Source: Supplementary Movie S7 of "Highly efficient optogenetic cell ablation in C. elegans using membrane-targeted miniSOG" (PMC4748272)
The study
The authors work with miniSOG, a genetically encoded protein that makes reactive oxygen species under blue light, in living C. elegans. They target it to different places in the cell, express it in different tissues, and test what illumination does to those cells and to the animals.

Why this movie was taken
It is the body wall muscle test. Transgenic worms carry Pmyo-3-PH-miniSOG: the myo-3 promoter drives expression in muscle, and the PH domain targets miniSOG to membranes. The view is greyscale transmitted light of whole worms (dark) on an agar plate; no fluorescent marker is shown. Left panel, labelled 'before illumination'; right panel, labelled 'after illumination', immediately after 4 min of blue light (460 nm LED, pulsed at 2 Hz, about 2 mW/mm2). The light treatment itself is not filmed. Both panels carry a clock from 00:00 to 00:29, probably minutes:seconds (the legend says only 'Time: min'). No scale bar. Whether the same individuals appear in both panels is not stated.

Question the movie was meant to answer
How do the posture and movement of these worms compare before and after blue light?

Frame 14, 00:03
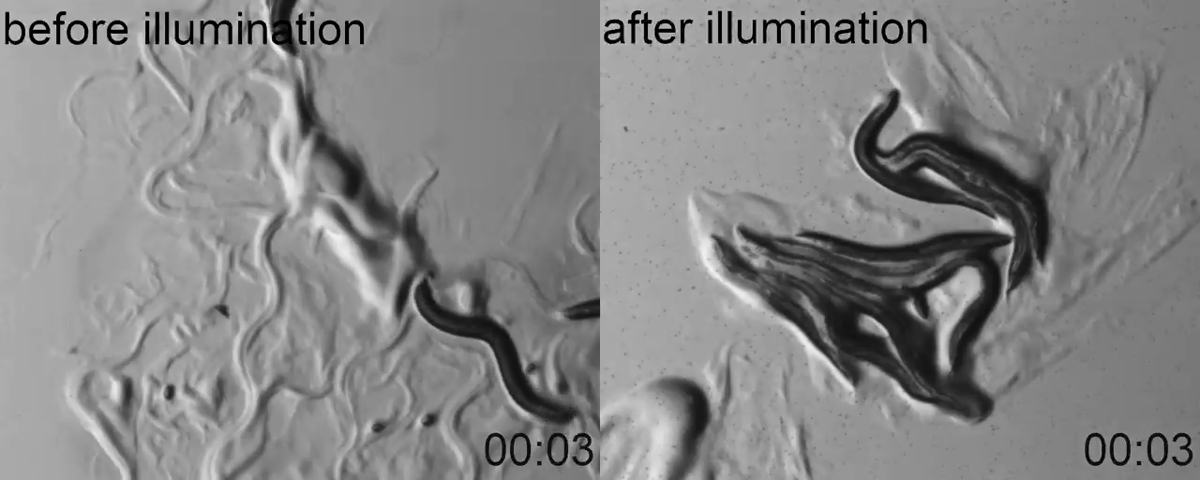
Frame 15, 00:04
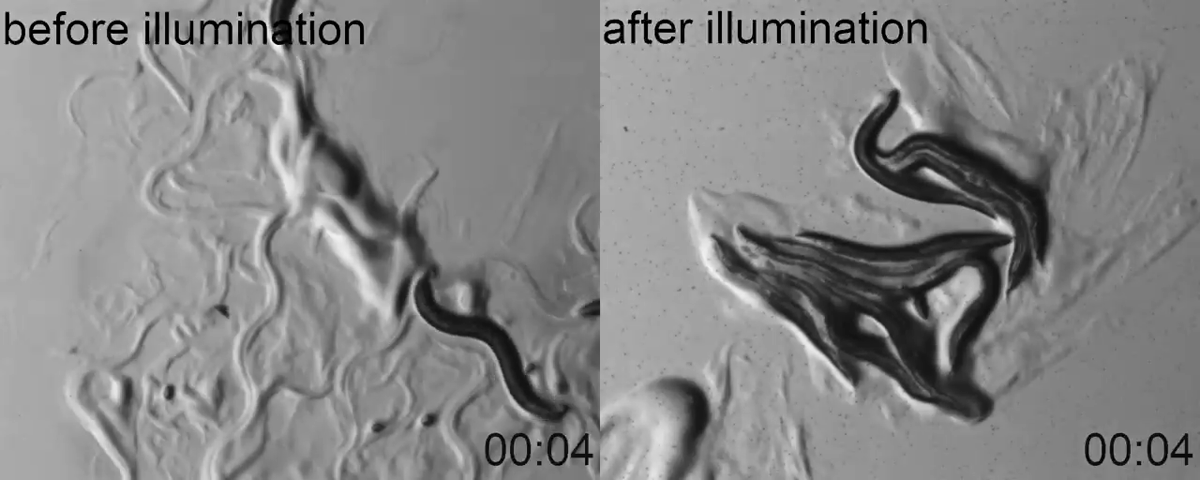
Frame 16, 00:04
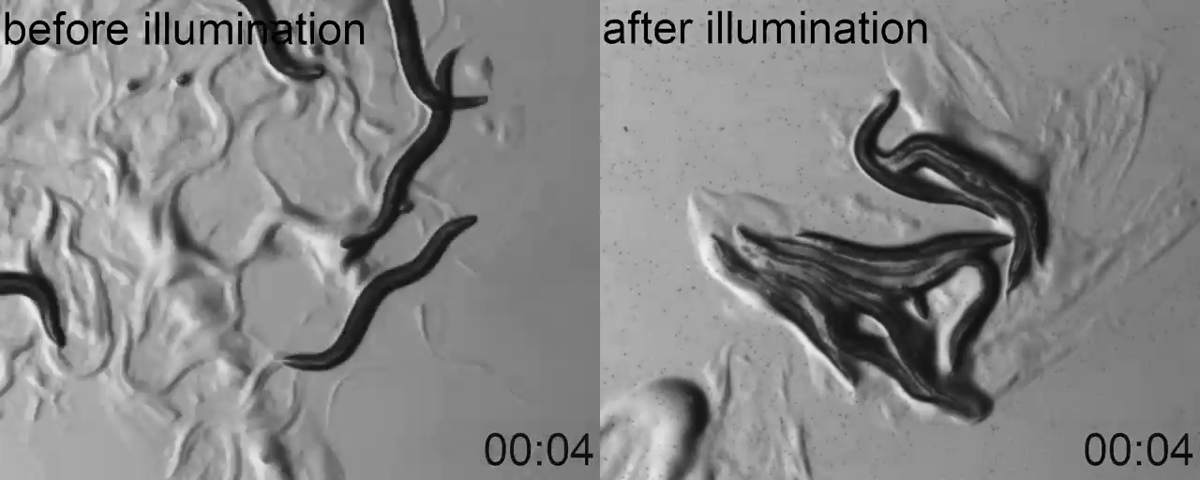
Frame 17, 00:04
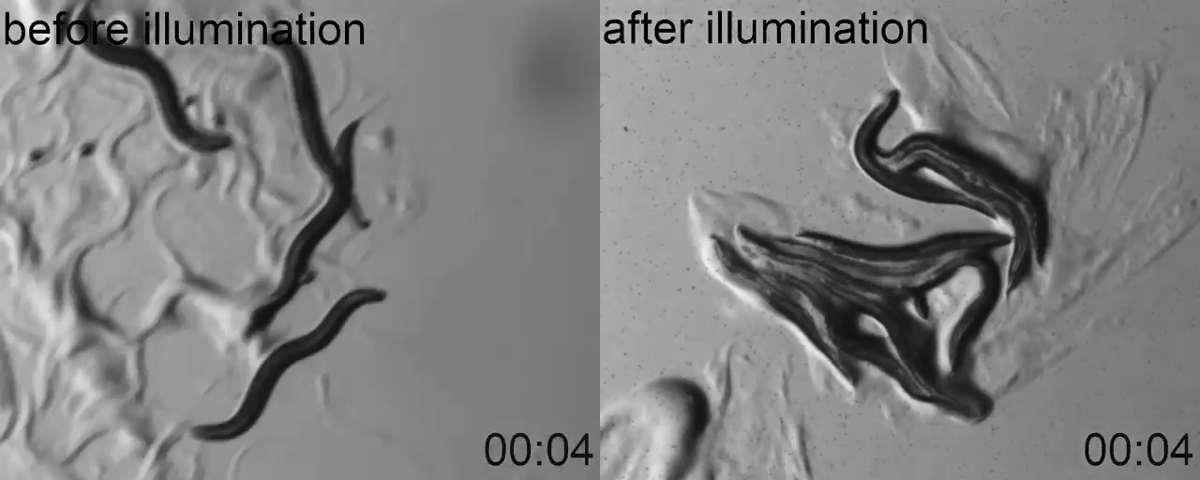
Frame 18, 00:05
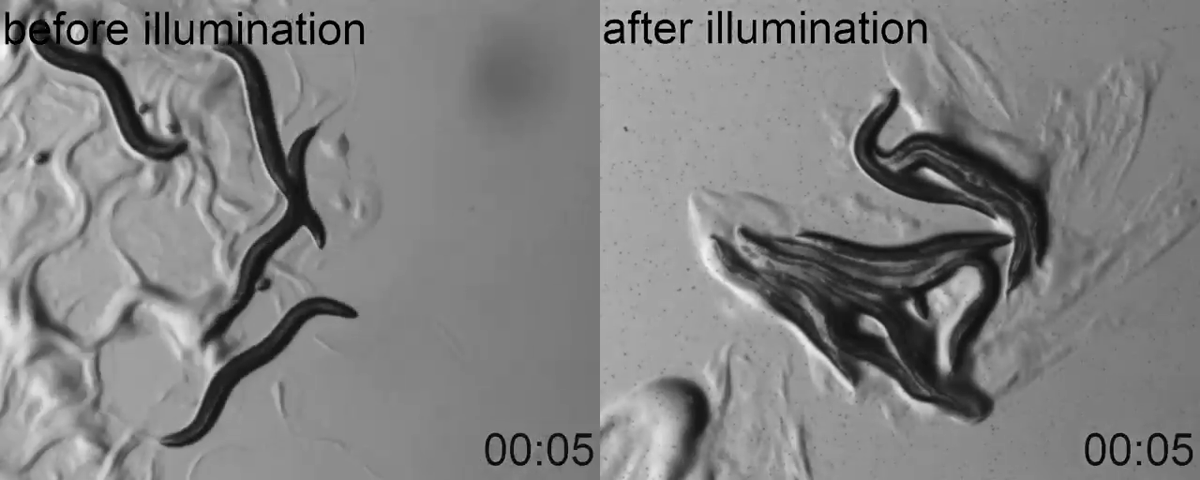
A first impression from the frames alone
Ends keep bending after light while no bend enters the body, so paralysis may have a boundary along the worm. Seen: several tips flex by a fraction of a body width, some repeatedly, while the adjoining bodies hold their shape and fine tapered ends stay still. Known: head muscles are driven by the nerve ring, neck muscles by nerve ring and ventral cord, and the rest by the cord; wave spread in crawling depends on each segment responding to the bend ahead. Inference: if the moving ends are heads, muscle damage may be uneven, or head muscle may still contract while body segments are too weak to take the bend up. A stop point matching the innervation boundary would suggest that neuromuscular drive matters as well as muscle damage. A head may also simply need less force than a body held by agar and neighbours.

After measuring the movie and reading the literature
Some paralysed worms still bend their tips
After light damage to their muscles the worms stop crawling, but 4 of 10 worm ends examined in the one muscle movie still change shape, although the paper says such worms show no local muscle twitching; whether the moving ends are heads was not established.

Several things this idea needs could not be tested: heads are not identified, no worm lies alone, and there is no measure of miniSOG level or muscle calcium. The one test of a boundary that was possible came out against it.

Worms whose muscles carry membrane-bound miniSOG stop crawling after blue light. I examined ten worm ends in the after-light panel. Four clearly change shape, two are ambiguous, and four are still or explained by a neighbour. The field drifts by at most 0.2 px.

One end gives a clean, end-restricted bend: the hooked worm's tip swings 5.75 px, straightens, and swings back. A lower-left tip and the inner end support it less firmly, because profile matching was poor or impossible there. The fourth moving end, at far left, wanders by several pixels, but its sideways motion is little greater than that of its body.

The claim that bodies hold still is only partly right. It is roughly true in the lower clump. In the upper clump both worms profiled along the body shift slowly by one to a few pixels, and one moves more in its body than at its tip. Neighbours may be pushing them. Another worm is still at both ends and between.

In the epidermal movies, one worm each from S2, S3 and S4 moves along its length under a similar measurement. This suggests, from three single worms against one clumped muscle movie, that the two kinds of paralysis differ.

The hooked worm's large bend fades within about 2% of its length, and the small shifts farther back change sign instead of stopping. Nerve-ring-driven muscles reach farther back than that (established knowledge). Weak contraction visible only where the body is thin and free is simpler, and the paper's dose curve fits partial damage. Cause remains inferred; the still worm shows that a free end alone is not enough. Spared head muscle, mosaic loss of the array and passive movement remain possible.

The paper does not report this. It says such worms 'did not undergo local muscle twitching' and cites this movie, which fits poorly with the movement seen unless body twitches were meant. Its definition of paralysis allows local contractions. Figure 4, the only main figure of this experiment, does not plot residual movement. Head-only movement is already a scoring category for worms paralysed by toxic protein in muscle. What is left as new is a single small instance, in one movie, awaiting isolated worms with heads marked.

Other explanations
1. Head muscle truly spared, by lower expression or different drive: about 15%. For: the clearest bend is at a probable head. Against: no match at the expected place (1 of 1 tested); one worm still at both ends. Untested: expression along the body.
2. Passive motion from neighbours, drying or sliding: about 15%. For: slow upper-clump body shifts, upR pattern, left1. Against: the hooked tip is free and reverses.
3. Mosaic loss of the transgene: about 12%. For: extrachromosomal array juEx6916, difference between worms. Against: should leave motile patches anywhere. Untested: no fluorescence shown.
4. Drift, focus or compression: about 5%. Against: drift at most 0.2 px and a repeated hooked outline. For: the bottom end is out of focus and the codec updates in bursts.
5. Pharyngeal or other non-body-wall motion: about 3%. Slow sideways bends do not look like pumping.

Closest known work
Nearest: PMC3592812 (opened, passages) and PMC4960250 (opened, passages). Worms with amyloid-beta in muscle are scored paralysed if they do not move or 'only moved their head when gently touched'. Same: local movement left in worms with muscle-toxic paralysis. Differs: slow protein toxicity and touch-evoked head movement; here acute light damage, no filmed touch, and heads not identified. What is left as new is only the instance: end movement after miniSOG muscle damage.
PMC4748272 (source; opened): same worms, says no local twitching.
PMC3357435 (opened, passages): myo-3-driven Arch slows then stops worms reversibly; no spared head in the passages read.
PMC5760098 (opened, passages): muscle silencing and pumping; no spared head in the passages read.
PMC8560089 (not opened; abstract): head-muscle inhibition and rhythm.
Eight searches (a check excluded as a paper read) found no report after miniSOG muscle damage; the search covers titles and abstracts only.

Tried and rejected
Dense optical flow drifted on textureless background; replaced by edge-profile matching on hand-drawn midlines. Threshold tip tracker failed on inner and left2. Isolated excursions on the fine1tail line and at the right_end tip coincide with poor matches or contacts and were not counted. Rejected: a clean stop at an innervation boundary; end restriction for left1; motion at all ends; 'no bend enters the body' for the upper clump. Detection control: similar code finds motion of 0.3-1.5 px SD along epidermal worms, so SD near 0.1 px in the still worm is not plain insensitivity, although codecs and frame intervals differ between movies.

